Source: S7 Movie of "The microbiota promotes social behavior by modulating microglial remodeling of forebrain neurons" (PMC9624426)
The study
The authors raise zebrafish larvae with or without their normal microbes and examine social behaviour, a group of forebrain neurons needed for it, and microglia, the brain's resident phagocytes.

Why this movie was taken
It is the control half of a live-imaging comparison. The larva is conventionalized (CVZ): made germ-free as an embryo, then given water from the parental tank on day 0. A companion movie shows a germ-free larva. Larvae were 7 days old, y321Et; UAS:GFP; mpeg1:mCherry. mpeg1:mCherry labels both microglia and circulating macrophages, the latter outside the brain. Single panel, greyscale, signal dark on a light background; by the caption this is mCherry, and the neuronal GFP does not appear to be shown. Each frame is a maximum-intensity projection of a spinning disk confocal stack (1 µm slices) through the forebrain, one volume per minute. The caption says 20 min; the printed clock runs 00:01 to 00:18, read here as minutes. Scale bar 20 µm. The brain boundary and orientation are not marked.

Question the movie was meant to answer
How do the shapes and processes of forebrain microglia behave over minutes in a larva with a normal microbiota, for comparison with a germ-free one?

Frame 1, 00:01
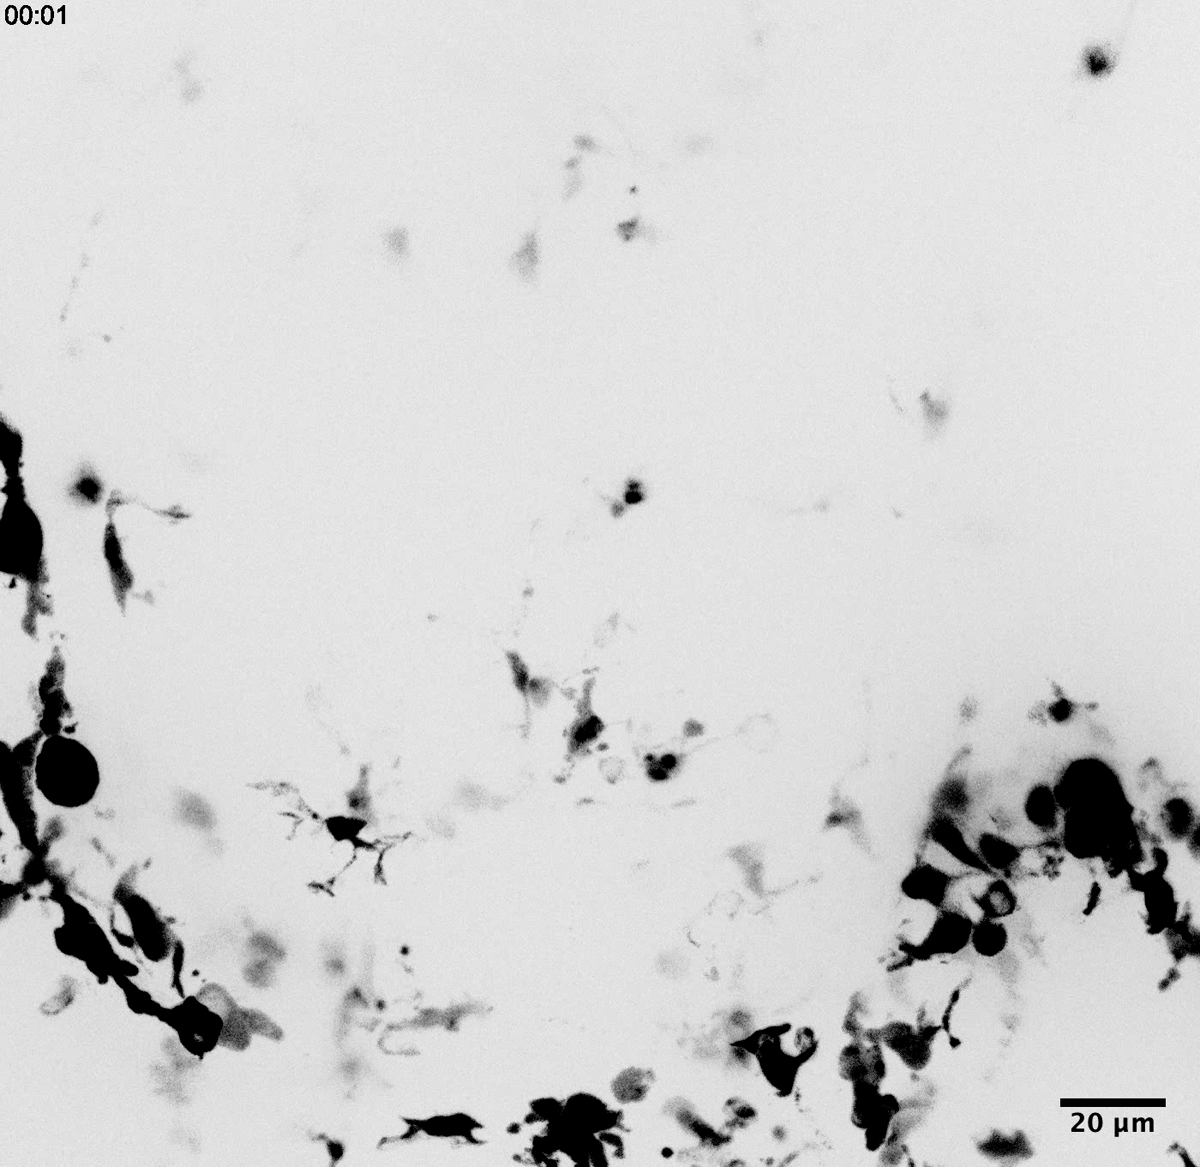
The system is the immune surveillance of a 7-day-old zebrafish forebrain. Microglia descend from early macrophages that enter the brain in the first days of life. In other work, they extend and retract actin-driven processes to sample neurons and synapses, clear dying cells and trim neuronal connections. In mice, gut microbes influence microglial maturation. This larva has its microbes, so its process dynamics set the baseline for the germ-free sibling condition.

mpeg1:mCherry marks the macrophage lineage, so identity has to come from shape and place. Scattered through the sparsely populated interior are small cells with fine processes, probably microglia. The clearest, in the lower left interior, has a compact soma of about 7 µm and forked arms spanning roughly 30 µm, a shape suited to sampling several directions at once. Others have few visible branches, though fainter or deeper arms could be lost. The strongly labelled, rounded and lobed cells crowded in chains and arcs around the periphery are more likely macrophages outside the brain, although the projection stacks depths and no boundary is marked. A few cells enclose pale, ring-like spaces, possibly phagosomes or vacuoles. One frame cannot show whether any process is extending or retracting.

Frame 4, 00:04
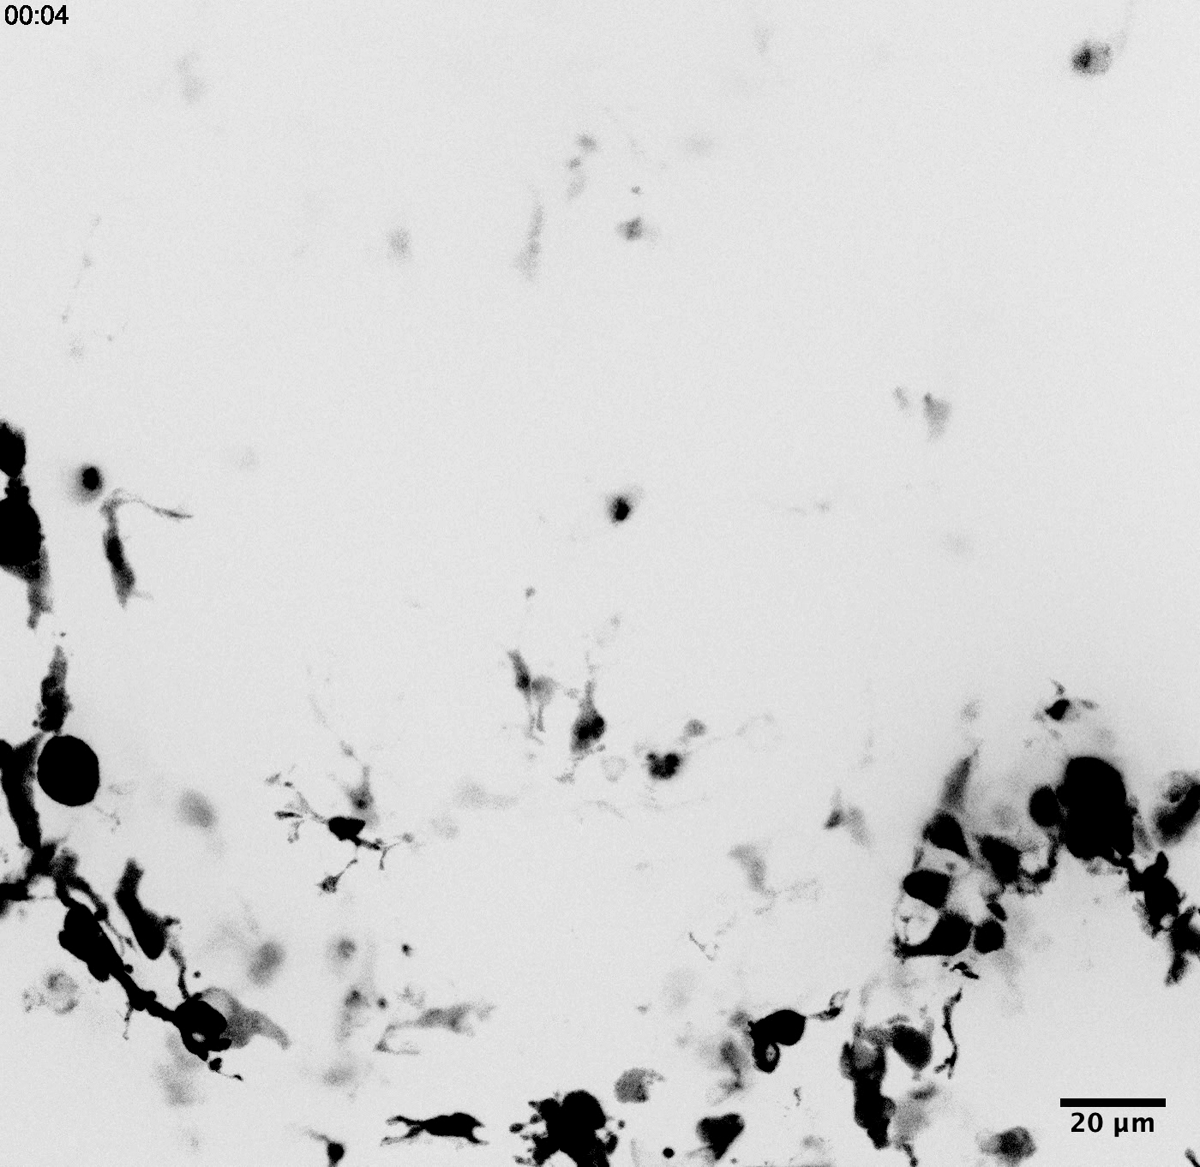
The probable microglia are remodelling their processes while most somata hold position, as expected for local surveillance. In the branched cell of the lower left interior, the soma barely moves, but several arms pull in by a few micrometres and their forks rearrange within three minutes. That net pace, roughly 1 µm per minute, is a lower limit, because one volume per minute hides faster cycles; arms could also leave the imaged depth. In other zebrafish work, thin actin filopodia extend at about 12 µm per minute and thicker branches, which also contain microtubules, at about 6 (PMC9674339). Not every process is equally labile: the hooked arm of the elongated cell near the left edge persists. A small central cell does move: its dense, two-lobed body slides about 4 µm onto its own pale lobe, so it only looks rounder.

The peripheral cells, probably macrophages, change faster. One near the lower edge of the right-hand cluster swaps its horned, cupped form for a rounder body with a long arm reaching to one side, while the largest rounded bodies stay still. A ring in that cluster vanishes within a minute, so some rings I called possible phagosomes may be transient membrane cups or folds.

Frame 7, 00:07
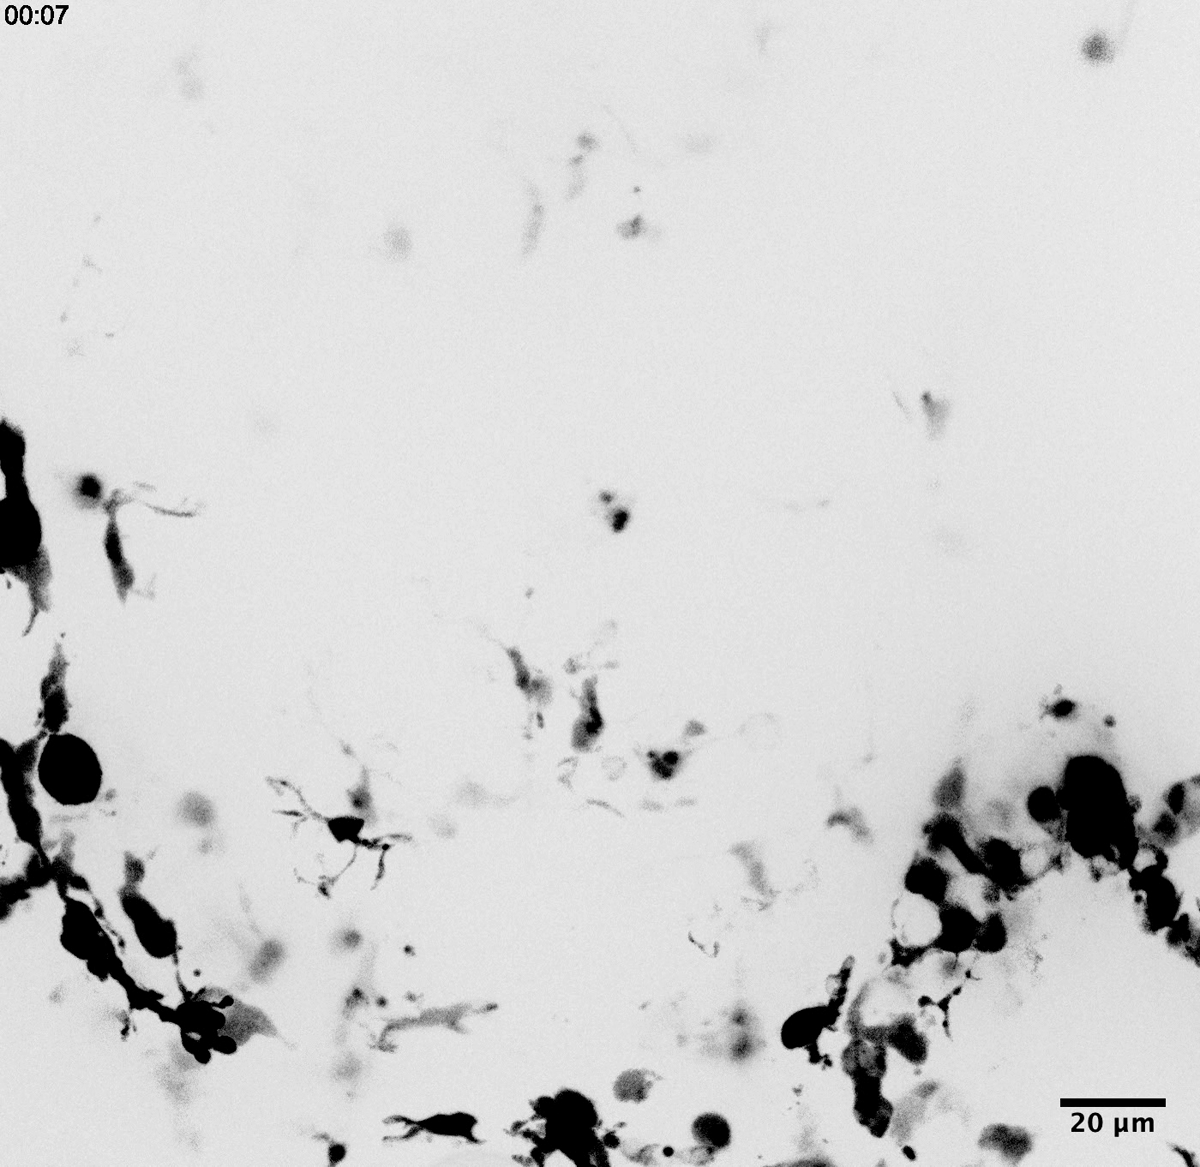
The probable microglia keep reshaping their arms around nearly fixed cell bodies, so each samples new tissue without migrating. In the branched lower-left cell, the knob on the lower arm gives way to slender forks, one reaching about 4 µm sideways by 00:05. A downward arm on the other side first shrinks, then regrows by about 6 µm between 00:05 and 00:06. That burst is close to the extension rate of thicker, microtubule-containing microglial branches in other zebrafish work (PMC9674339), so growth can be much faster than the net change over several minutes. The elongated cell near the left edge keeps its hooked arm but extends it by about 2 µm and shows a clear side branch, so even persistent processes have labile tips. The small central cell's dense body slides on another 2 µm, and its pale lobe reappears on the opposite side, so the cell has shifted its contents past that lobe.

The probable macrophages can also move their bodies. The arm-bearing cell beside the right-hand cluster loses a ring, swings its arm and shifts about 5 µm toward that arm, consistent with protrusion-led crawling. Meanwhile, a ring of roughly 8 µm within the cluster persists, clears and rounds up. It may be a vacuole or membrane wrapped around unlabelled material, so not all rings are fleeting folds.

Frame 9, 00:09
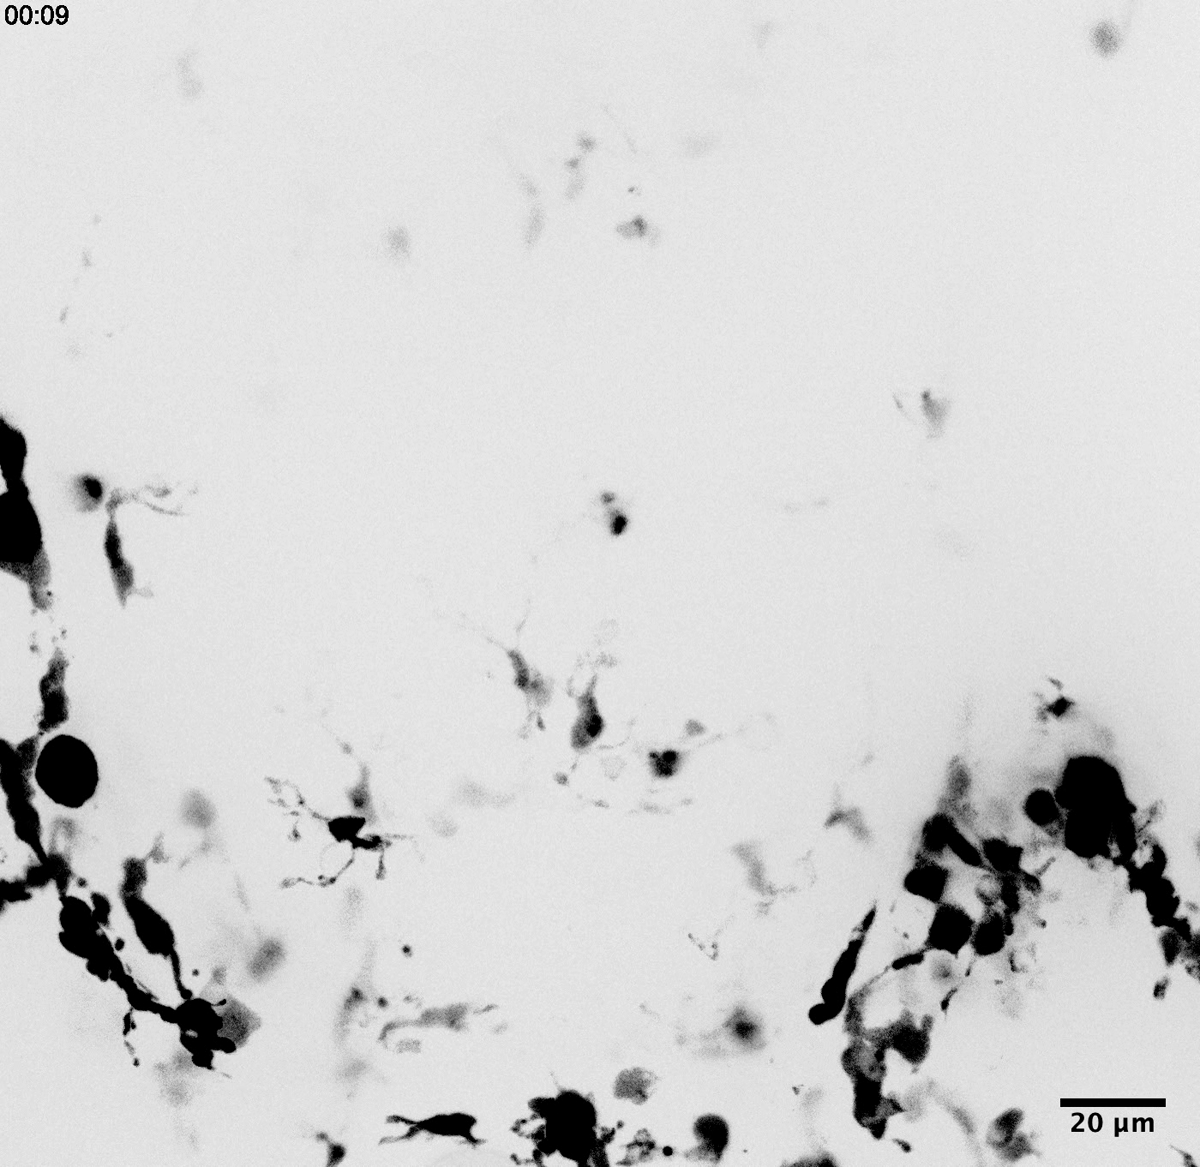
The probable macrophage beside the right-hand cluster now shows how these cells can move: it extends first, then its body follows. Within one minute its arm lengthens by about 10 µm while the rounded body stays near its old position and drops its small side projections. In the next minute the body streams about 6 µm into the arm, leaving a spindle roughly 23 µm long. Actin-driven protrusion followed by myosin contraction at the rear would probably produce this sequence.

The 8 µm ring in the cluster opens: by 00:09 its thin outer rim has broken into fragments, but the clear space inside is still there, framed by two dense cells. A vacuole collapsing is therefore unlikely. More probably thin membrane sheets had bridged a gap or an unlabelled object between neighbouring cells.

The probable microglia instead keep sampling from fixed somata. The branched lower-left cell extends the sideways fork of its lower arm by about 3 µm, while a downward arm withdraws and regrows within two minutes; a central cell sends out a fine process. The elongated left-edge cell's hooked arm splays and shortens by about 3 µm, reversing its earlier extension.

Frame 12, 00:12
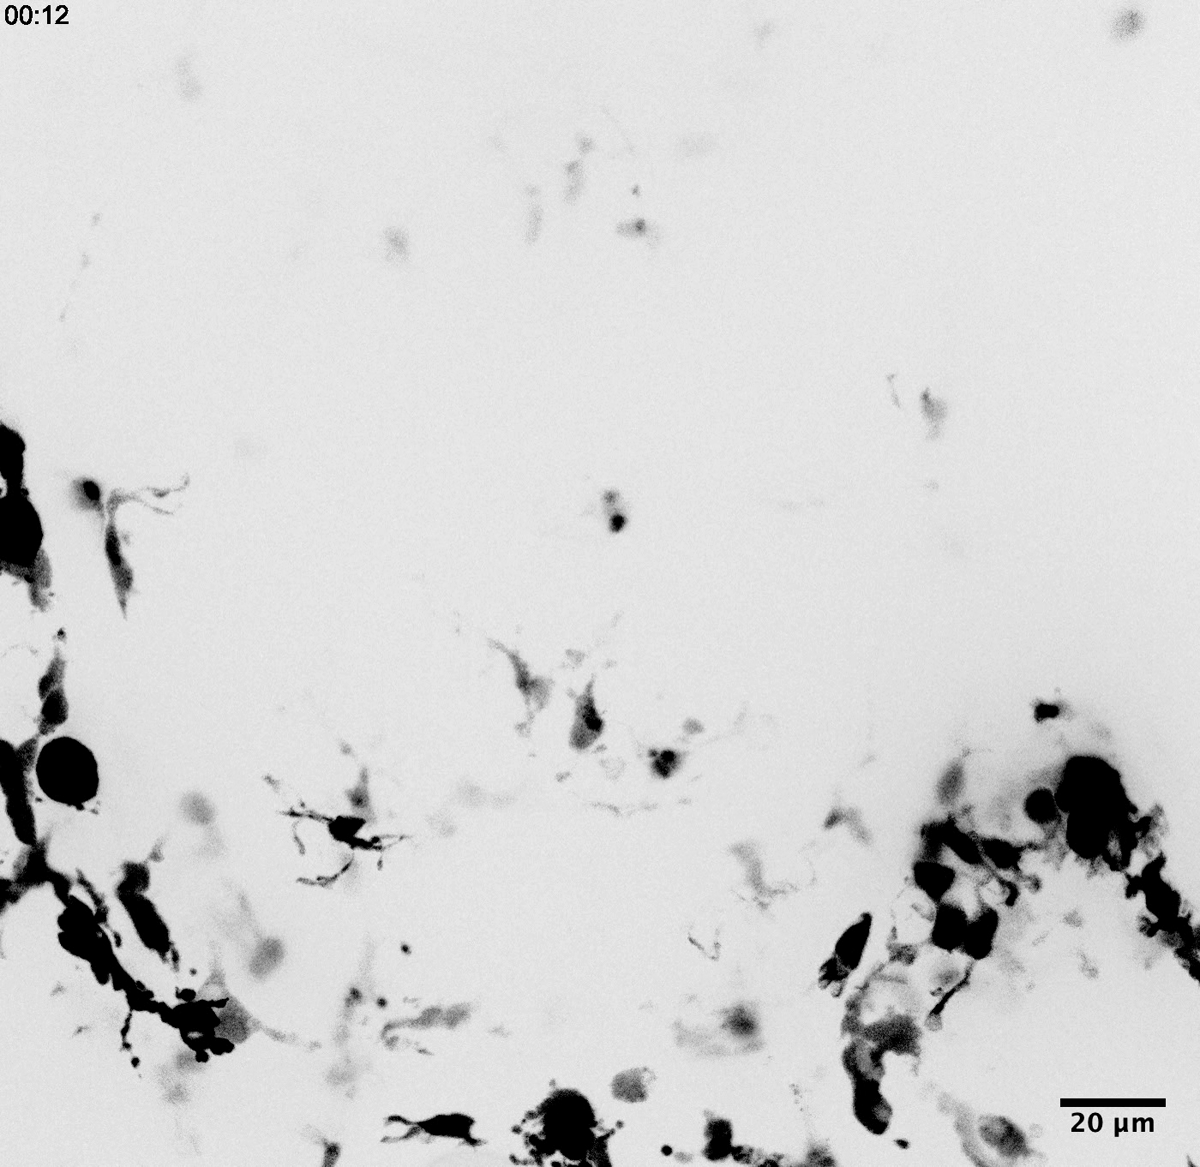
The probable macrophage beside the right-hand cluster completes a crawling step, stalls, then protrudes from its old rear. In the first minute its spindle shortens from about 24 to 12 µm, mostly because the lower end pulls in by about 9 µm, and the body is carried about 8 µm forward, as expected if myosin retracts the rear. For the next two minutes the body moves less than 2 µm per minute. The end that had retracted puts out a pale, thin-rimmed cup, which gives way within a minute to several short fingers. The former rear is therefore active again, and the cell looks more like it is probing back and forth than crawling persistently. The cup supports reading some rings as temporary membrane ruffles; whether it takes up fluid or particles cannot be seen. In the cluster, an elongated loop at 00:11 becomes a rounder ring of about 5 µm by 00:12.

The probable microglia trade branches around fixed somata. The branched lower-left cell draws its left-hand spray into fewer, hooked arms, and its lower arm reaches out until 00:10, then pulls back about 4 µm. One central cell loses fine upper processes; its neighbour loses one and strengthens another. The left-edge cell drops a side foot from its body as an upper arm re-extends, so loss and growth occur within one cell.

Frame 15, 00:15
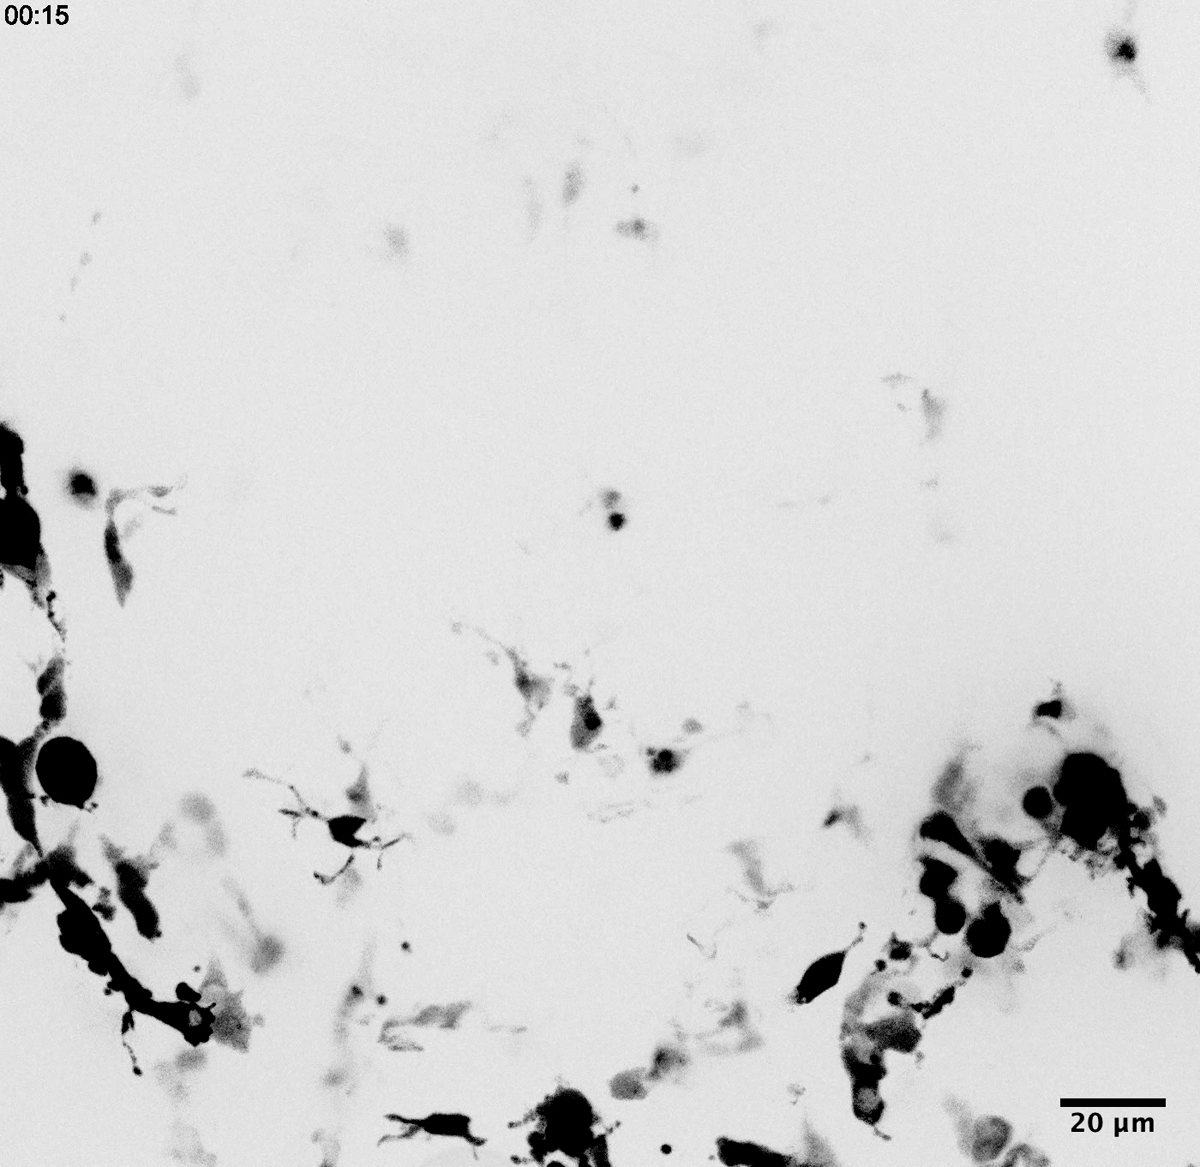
The probable macrophage beside the right-hand cluster has reversed its polarity and now crawls toward its former rear. Its lower fingers merge into one blunt front that advances about 7 µm by 00:13. The body then follows, shifting about 9 µm over the interval, while the old end thins into a knobbed trailing tail. That suggests actin growth at the new front and myosin contraction behind it. I called this cell a back-and-forth prober at 00:12; the fingers now look like the start of a real turn.

Near the lower centre, a rounded dense body parts from a pale, branched cell that stays behind. It shifts about 17 µm, roughly 12 µm of it between 00:13 and 00:14, and reaches the edge of a second pale cell. It is probably a separate, fast-moving macrophage that had overlapped the branched cell, although its identity across that jump is inferred.

In the cluster, another ring clears, then breaks up by 00:15, again suggesting a temporary wrap. By contrast, a pale spot inside the dense cell ending the left-hand chain persists and widens from about 2 to 3 µm within a minute, as an enlarging vacuole or phagosome might.

The probable microglia still sample locally: the branched lower-left cell lengthens a forked arm by about 4 µm and shortens its lower arm by about 3 µm around a fixed soma. A process-bearing cell of uncertain identity near the upper right edge sharpens and shifts about 5 µm, perhaps moving into the imaged depth.

